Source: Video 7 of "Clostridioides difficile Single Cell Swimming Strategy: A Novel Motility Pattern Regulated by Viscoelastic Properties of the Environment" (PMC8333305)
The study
The authors film C. difficile, a gut bacterium with flagella all around the cell, and track thousands of single cells to describe how they swim and whether this depends on the physical properties of the medium.

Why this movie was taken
It is one of three repeats of a concentration series with the long-chain polymer K90 polyvinylpyrrolidone (PVP), which raises the matrix elasticity of the medium. Strain 630 Δerm in 10% BHIS broth/PBS, sealed anaerobically under a cover slip and filmed at room temperature, normally 15 min after sealing. 10x phase contrast, inverted grey-scale, no fluorescent marker; recorded at 30 fps. Median cell length is about 5 µm. Single panel: excerpts apparently follow one another in increasing PVP; the series used was 0.4, 0.8, 1.6, 3.2, 3.6 and 6.4% (w/v). The first frame is labelled 0.4%; the last shows no concentration label. The clock (top right, apparently seconds) reads 0.000 in the first frame and 10.433 in the last, and probably restarts with each excerpt. Scale bar 20 µm. The paper does not identify the larger round objects.

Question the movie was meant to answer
Does the movement of the bacteria differ between PVP concentrations, and if so, how?

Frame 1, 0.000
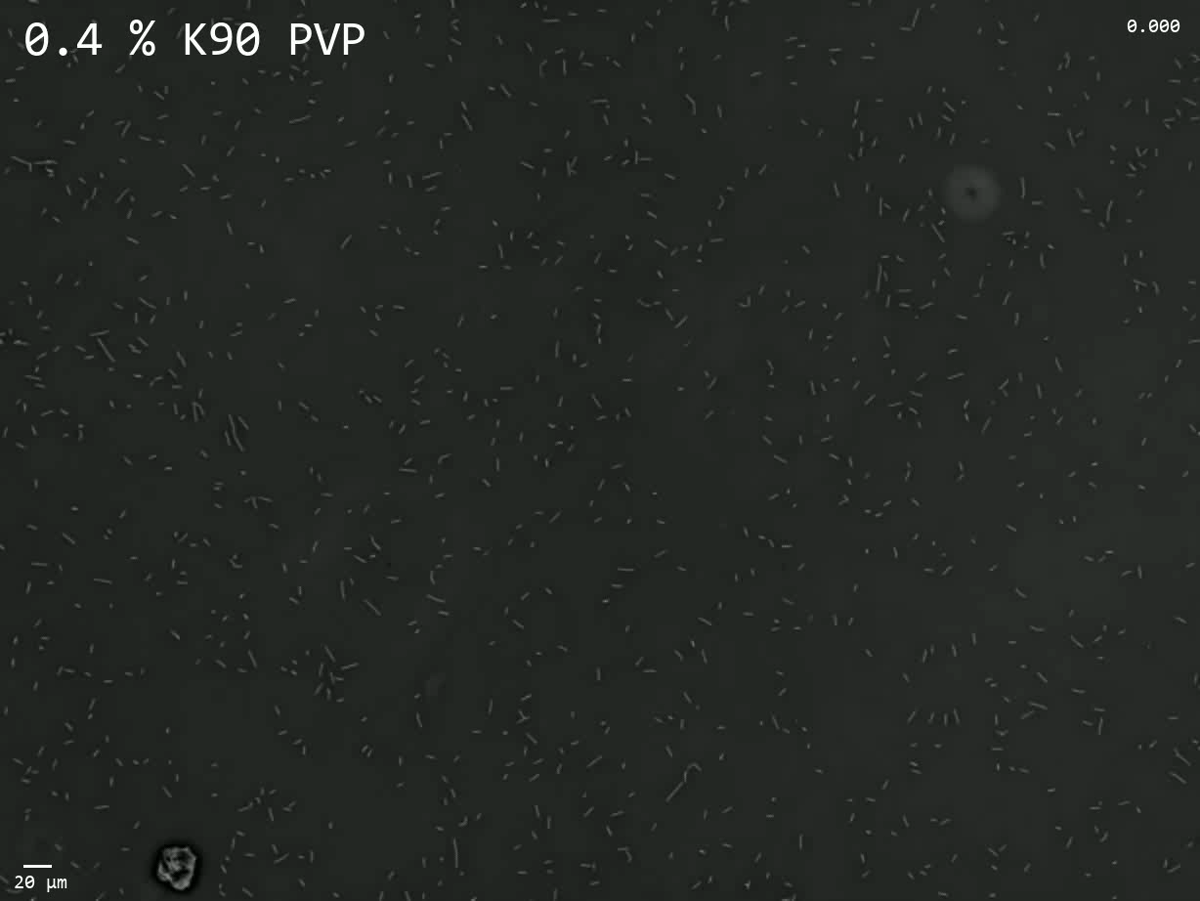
Hundreds of *C. difficile* cells are suspended in a dilute polymer solution, each a separate rod a few micrometres long, of a species that can swim as single cells. Flagella cover the whole cell, too thin to see here. In better-studied bacteria with this arrangement, such as *E. coli*, ion-driven motors turn the helical filaments, which bundle behind the body and push it forward; reversing or disrupting that rotation reorients the cell. At this scale viscous drag dwarfs inertia, so a cell stops almost as soon as its motors do, and its path records motor and flagellar action plus Brownian motion and any flow.

The experiment changes the medium. Long PVP chains add viscosity and, as they begin to overlap and entangle, elasticity, which could alter drag, bundle formation or how straight a cell is held. At 0.4%, the lowest dose, the chains probably entangle little.

The population is well dispersed: mostly single rods in all orientations, with no large aggregates or common alignment that would suggest strong flow. The longer rods are probably cells nearing division or unseparated pairs, while the shortest may be tilted out of the focal plane. One frame cannot show which cells are swimming; that needs displacement over time.

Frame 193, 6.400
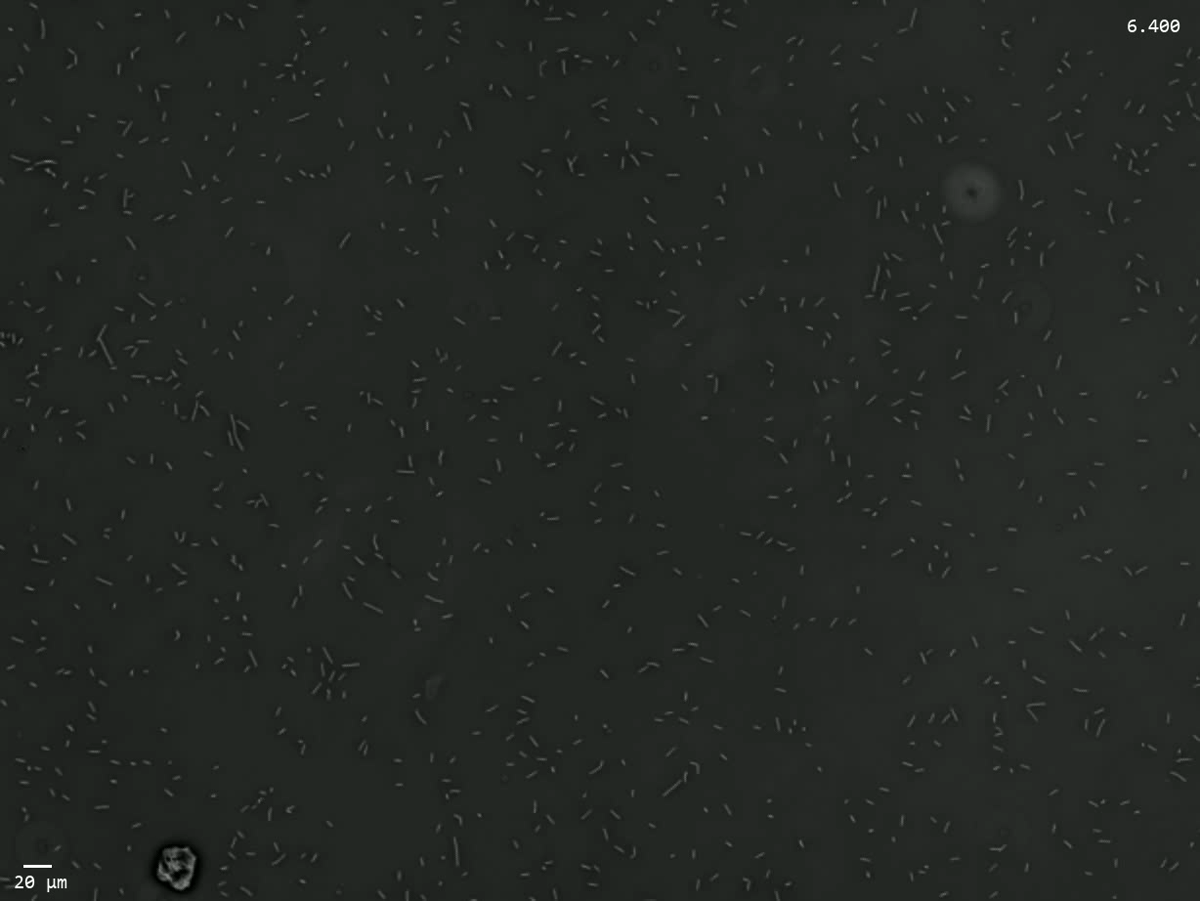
At 0.4% PVP, *C. difficile* cells go almost nowhere: over about 6 s some 96% end within 5 µm, one body length, of where they began, and local groupings survive. The dark-rimmed body and the continuous clock show that this is still the same field and dose.

Most of the motion looks Brownian. The typical rod drifts little more than a micrometre in 4 s and turns by about 10° in a second, in no common direction, as expected for a free 5 µm rod in a medium not much thicker than water. Only a few per cent hold both place and angle, so few cells can be stuck to the glass.

A small minority, roughly one cell in fourteen, makes brief jerks of a micrometre or so along its own axis, forward and then back. Diffusion should not favour the axis so strongly, so these are probably short bursts of thrust that cancel out. No cell turns such bursts into a run. Idle motors, flagella failing to bundle, or reversals too quick to see could each explain why the rest gain no ground, but none is visible.

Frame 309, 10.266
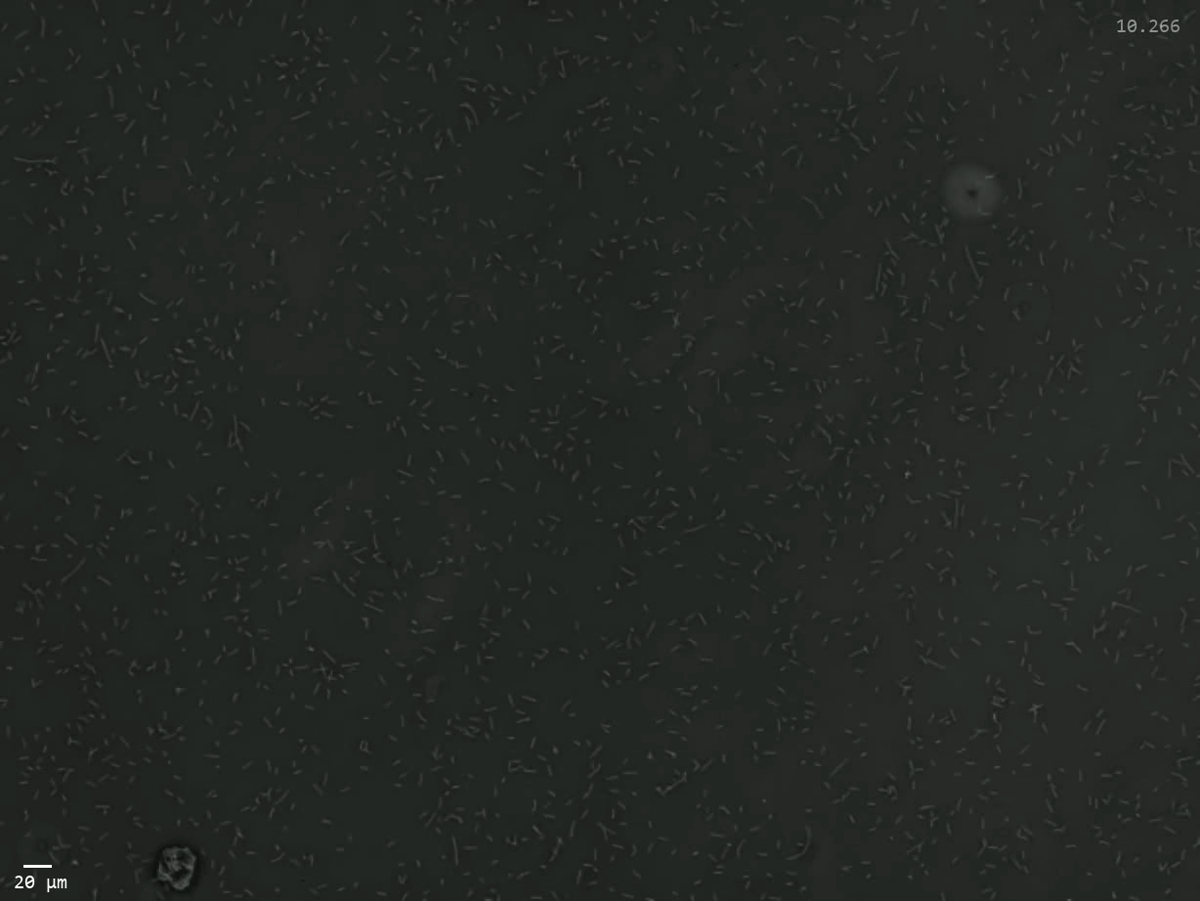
At 0.4% PVP, most *C. difficile* cells continue to jitter in place. Up to about 9.6 s, the long rods and many neighbouring groups keep their places, while rods shift and turn slightly in no shared direction. The displacement per second has not changed since the start, so the cells are neither settling nor waking up. They turn too freely to be held by the glass; rather, they are not converting motor work, if there is any, into travel. It does not show that PVP stopped them, because there is no higher dose to compare yet.

The sudden crowding at 10.266 is not growth or division, which would take far longer. Rods from the outgoing field persist at reduced contrast among a second set of equally faint rods, and the clock is fading too, so two excerpts are probably dissolving into each other. Swimming in the next dose cannot be judged from this blend.

The haloed round object barely fades while the dark-rimmed body does, so the halo probably belongs to the optics.

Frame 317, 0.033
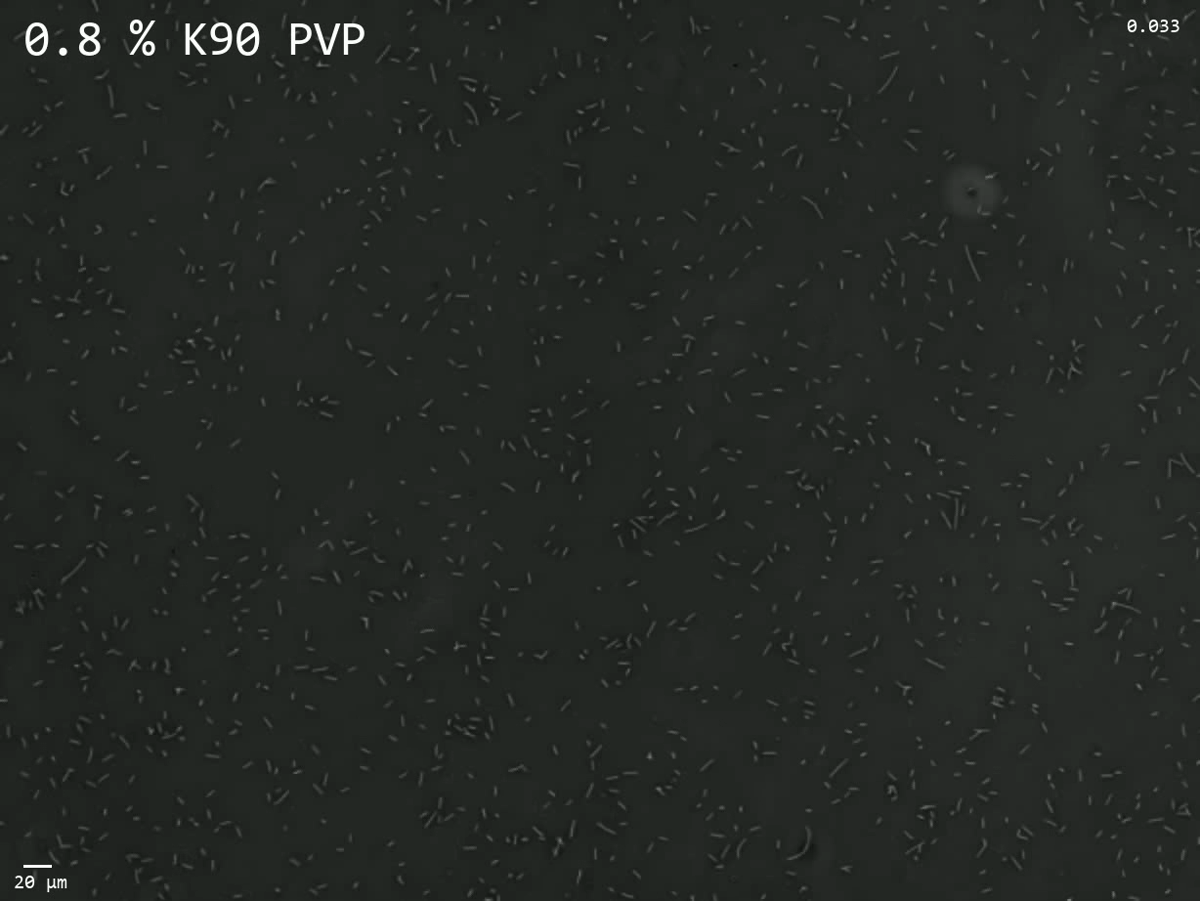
A second population of *C. difficile* is now in view, in 0.8% PVP, so nothing that differs from the previous field is a response by the same cells. Doubling the polymer raises viscosity and brings neighbouring chains closer to overlapping. Probably that begins to add elasticity, which could resist sideways wobble of a swimming rod or change how its flagella bundle, but no such effect can be seen yet.

These cells are again mostly separate rods in mixed orientations, with loose local groups and a few long or V-shaped pairs that may be incompletely separated daughters. The dose has therefore not visibly clumped or aligned them. The incoming rods keep their places during the dissolve, but their clock is only just starting, so they were probably held on a still image; this is not evidence of immobility.

The haloed object persists in the new sample, confirming that it belongs to the optics, whereas the dark-rimmed body belonged to the 0.4% sample.

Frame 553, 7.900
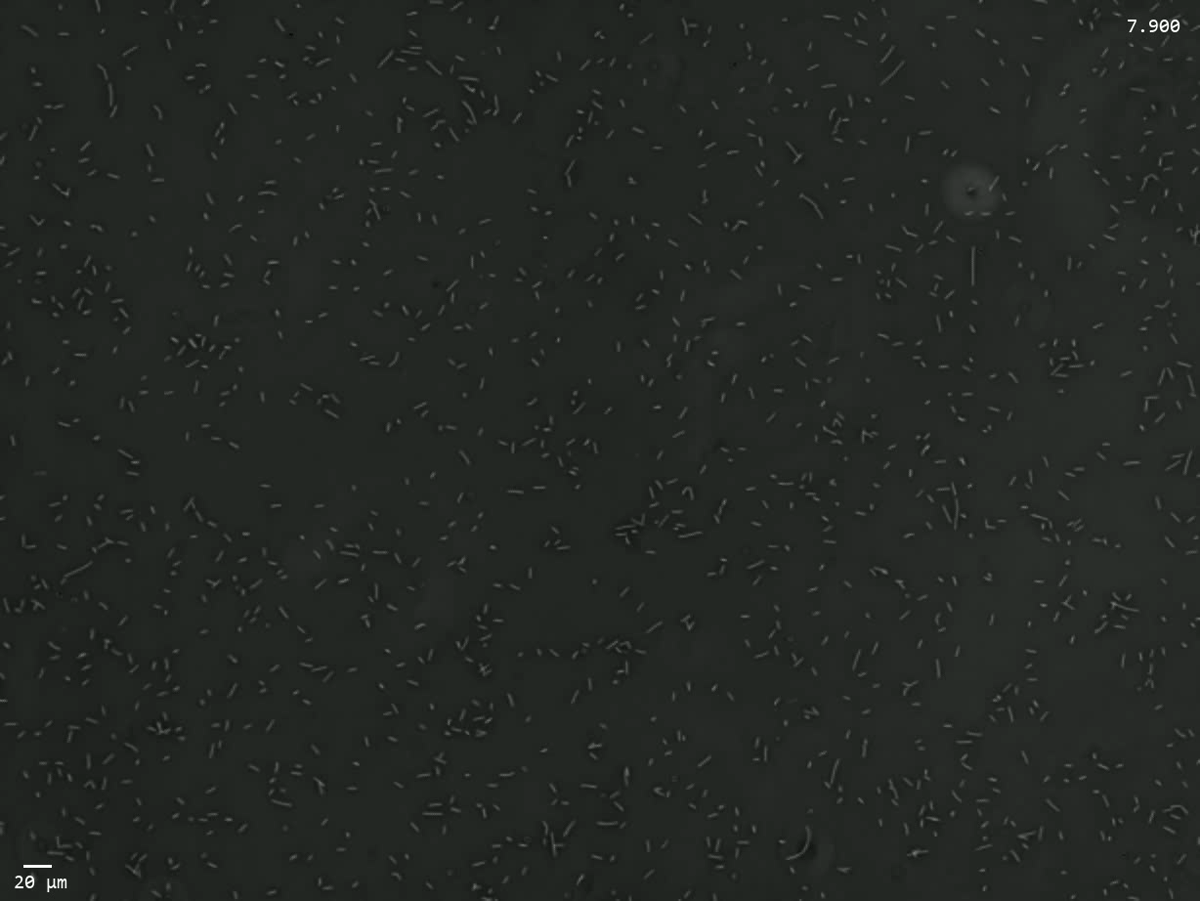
At 0.8% PVP, *C. difficile* cells are swimming, but back and forth. About half of them slide along their own axis at some 7 µm/s, go only 1.5 µm or so (rarely more than 3.5 µm), then reverse about half a second later without turning round. In 1 s a typical cell therefore ends little more than a micrometre from where it began, and loose groups stay recognisable for nearly 8 s. Diffusion cannot produce this: the moves lie along the body axis, exceed sideways motion several-fold and alternate rhythmically. Flow would carry neighbours the same way, and these cells go in all directions.

One very long rod, about 27 µm and probably a filament or unseparated chain, does the same on a larger scale. It shuttles lengthwise by about 5 µm, with a round trip of little over a second, while swinging gradually through some 20°. Its many flagella must therefore switch nearly together, or bundles at its two ends must take turns.

Most 0.4% cells only jittered, so more cells here show propulsion, yet hardly any gains ground. Frequent reversal, not lack of thrust, now limits travel. In *E. coli*, lengthwise reversals also occur, when the bundle re-forms at the other end or a curly-filament strain switches its motors (PMC7522084).

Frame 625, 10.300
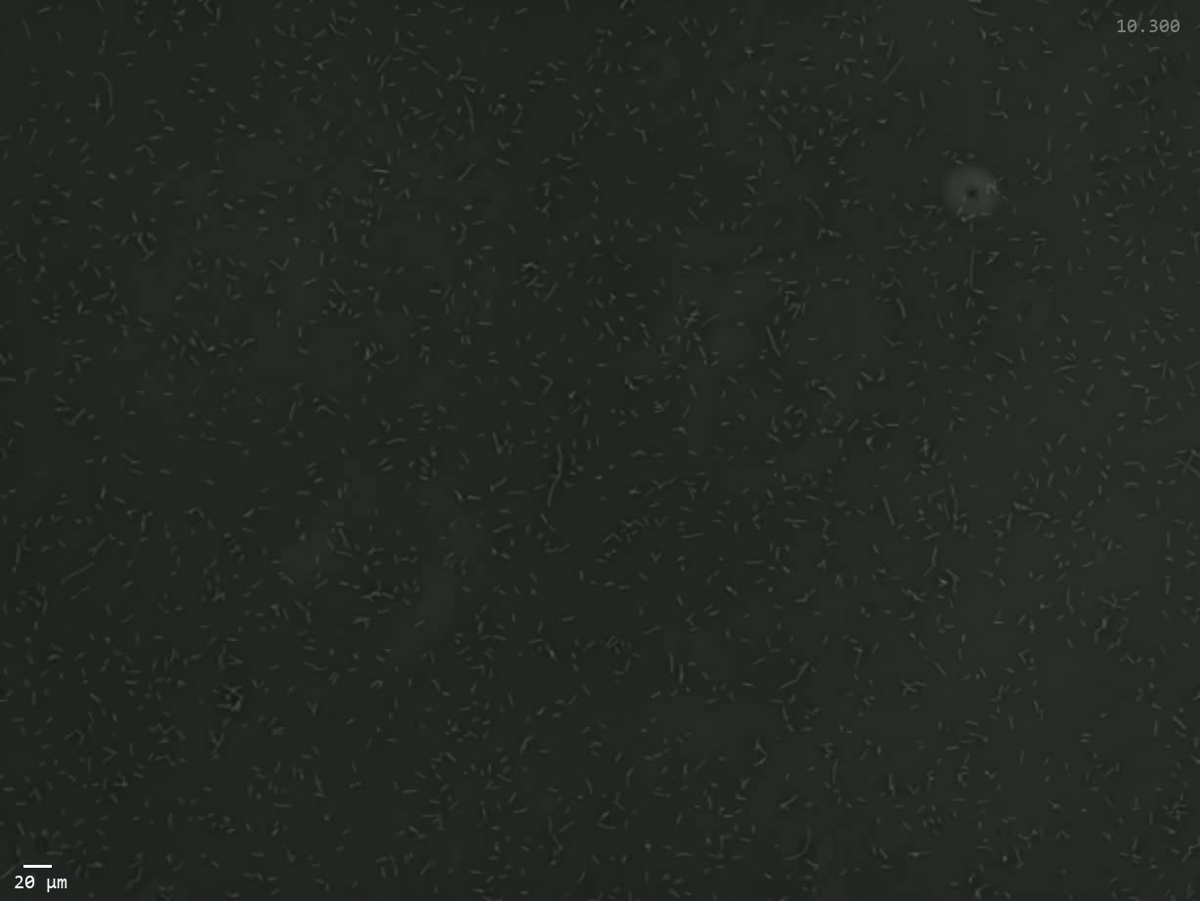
At 0.8% PVP, *C. difficile* cells keep shuttling until at least 9.9 s, without the population spreading or drifting. The share of moving cells and the length of their steps stay as they were earlier, so this is a steady swimming pattern and not a response that is building up or wearing off. The knot of short rods to the right of the longest one keeps rearranging yet stays a knot, because each member retraces its last step. Brownian motion still adds the slower wandering and turning, but it would not give repeated moves along the body axis.

The longest rod stays nearly in line, with at most a slight tilt or bend, and still slides several micrometres forward and back along its length. A cell whose thrust keeps changing sign can work hard and stay in place.

At 10.300 the field is dissolving into a third population, probably the 1.6% sample: the long 0.8% rods persist faintly among unfamiliar cells, including a new long, wavy one. The apparent crowding is overlap, so it says nothing about how the higher dose affects swimming.

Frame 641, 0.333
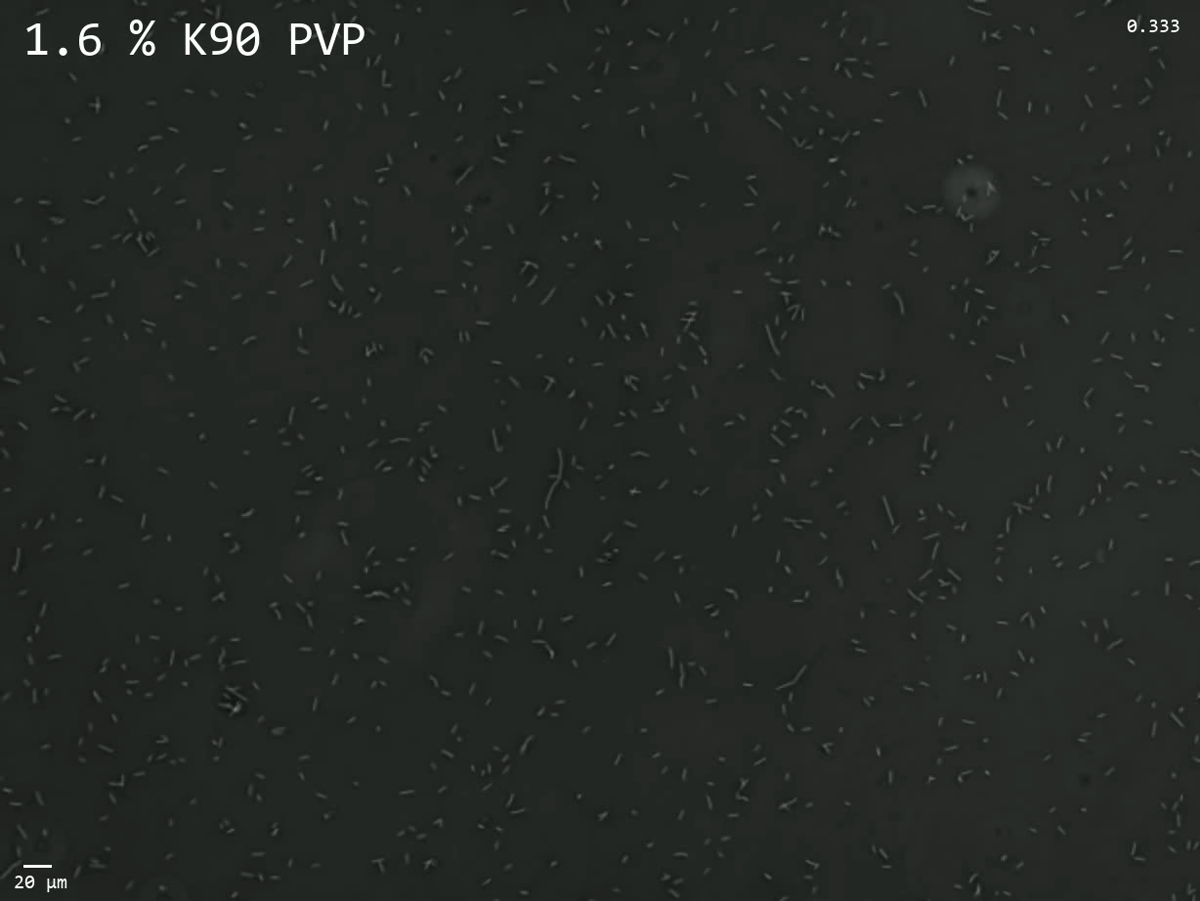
A third *C. difficile* population is now in view, in 1.6% PVP as the previous note expected, and it has barely had time to move. Between 0.066 and 0.333 s most rods keep their places and angles, with only slight shifts in a few. A cell swimming at 10 µm/s would cover less than 3 µm in that time, so this stillness does not mean that motility has stopped.

At this dose the PVP chains probably overlap, making the medium several times more viscous than water and more elastic. Higher viscosity should damp Brownian motion, so long, straight travel here would point more clearly to flagellar thrust.

The cells remain dispersed, with a few local knots, and show no common alignment. They look sparser than at 0.8%, which probably reflects loading or the chosen field rather than a polymer effect. The wavy rod, roughly 50 µm or ten median lengths, is probably a filament or an unseparated chain.

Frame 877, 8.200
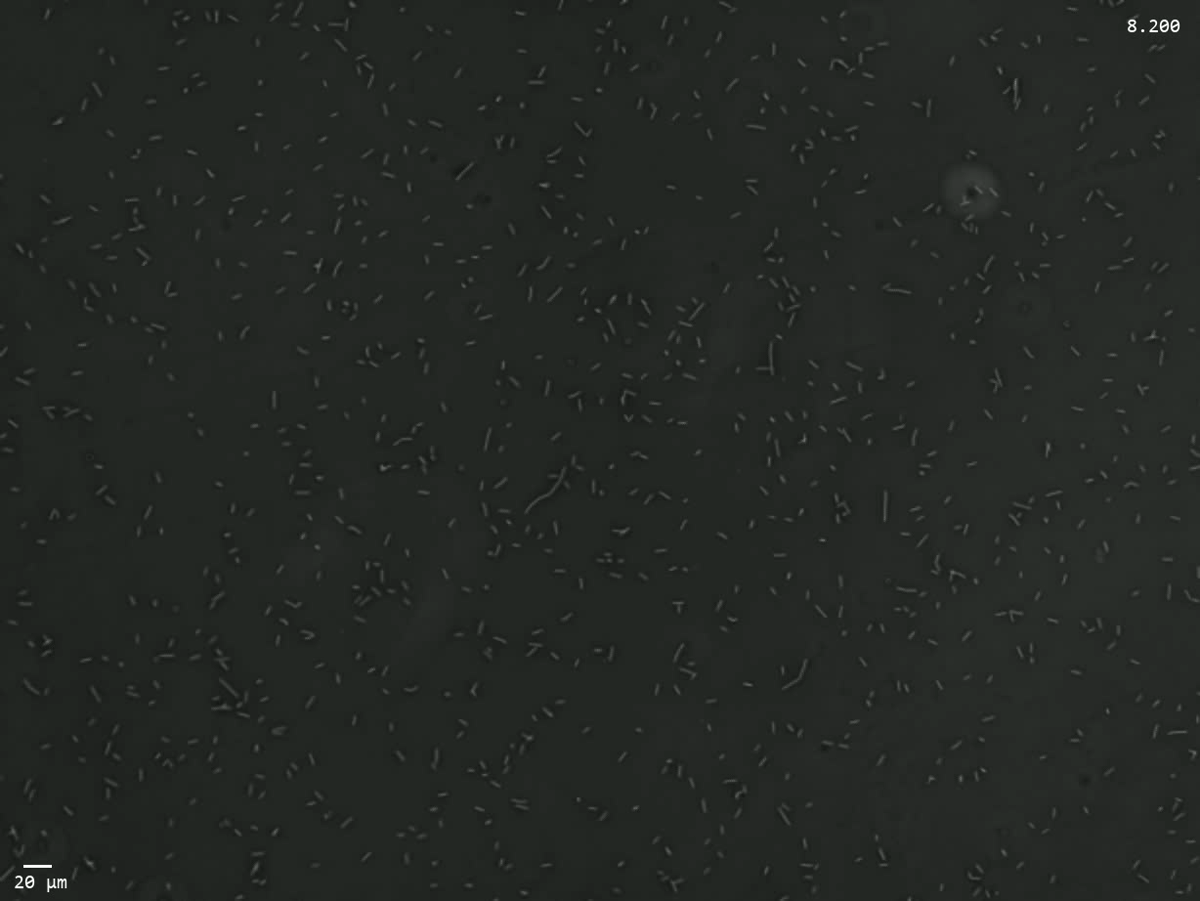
At 1.6% PVP, *C. difficile* cells go further before turning back. Moving rods still slide along their axis at about 7 to 8 µm/s, but a typical leg is now about 5 µm and lasts over a second, against 1.5 µm and half a second at 0.8%. About 40% of the cells shuttle in this way, roughly one in seven runs on without returning for a second or more, and the remaining cells jitter or stay put. Speed along a leg has changed little, so the gain comes mainly from fewer reversals. This exchanges neighbours more widely: many knots and rows of short rods disperse and others form within 8 s. Moves share no direction, so flow is not carrying the cells.

Some short rods gather into a knot beside a long straight rod by about 4 s and stay together, perhaps through chance collision or weak adhesion.

The wavy filament snakes along its own length by 10 µm or more and back, in cycles of a few seconds, while turning by some 30 to 35°. That straight rod turns by about 20° but hardly moves lengthwise. Length therefore does not prevent propulsion, even at ten times the median. In *E. coli*, thicker polymer solutions suppress tumbling (PMC4938119); something similar may be happening to reversals here, but that is a guess.

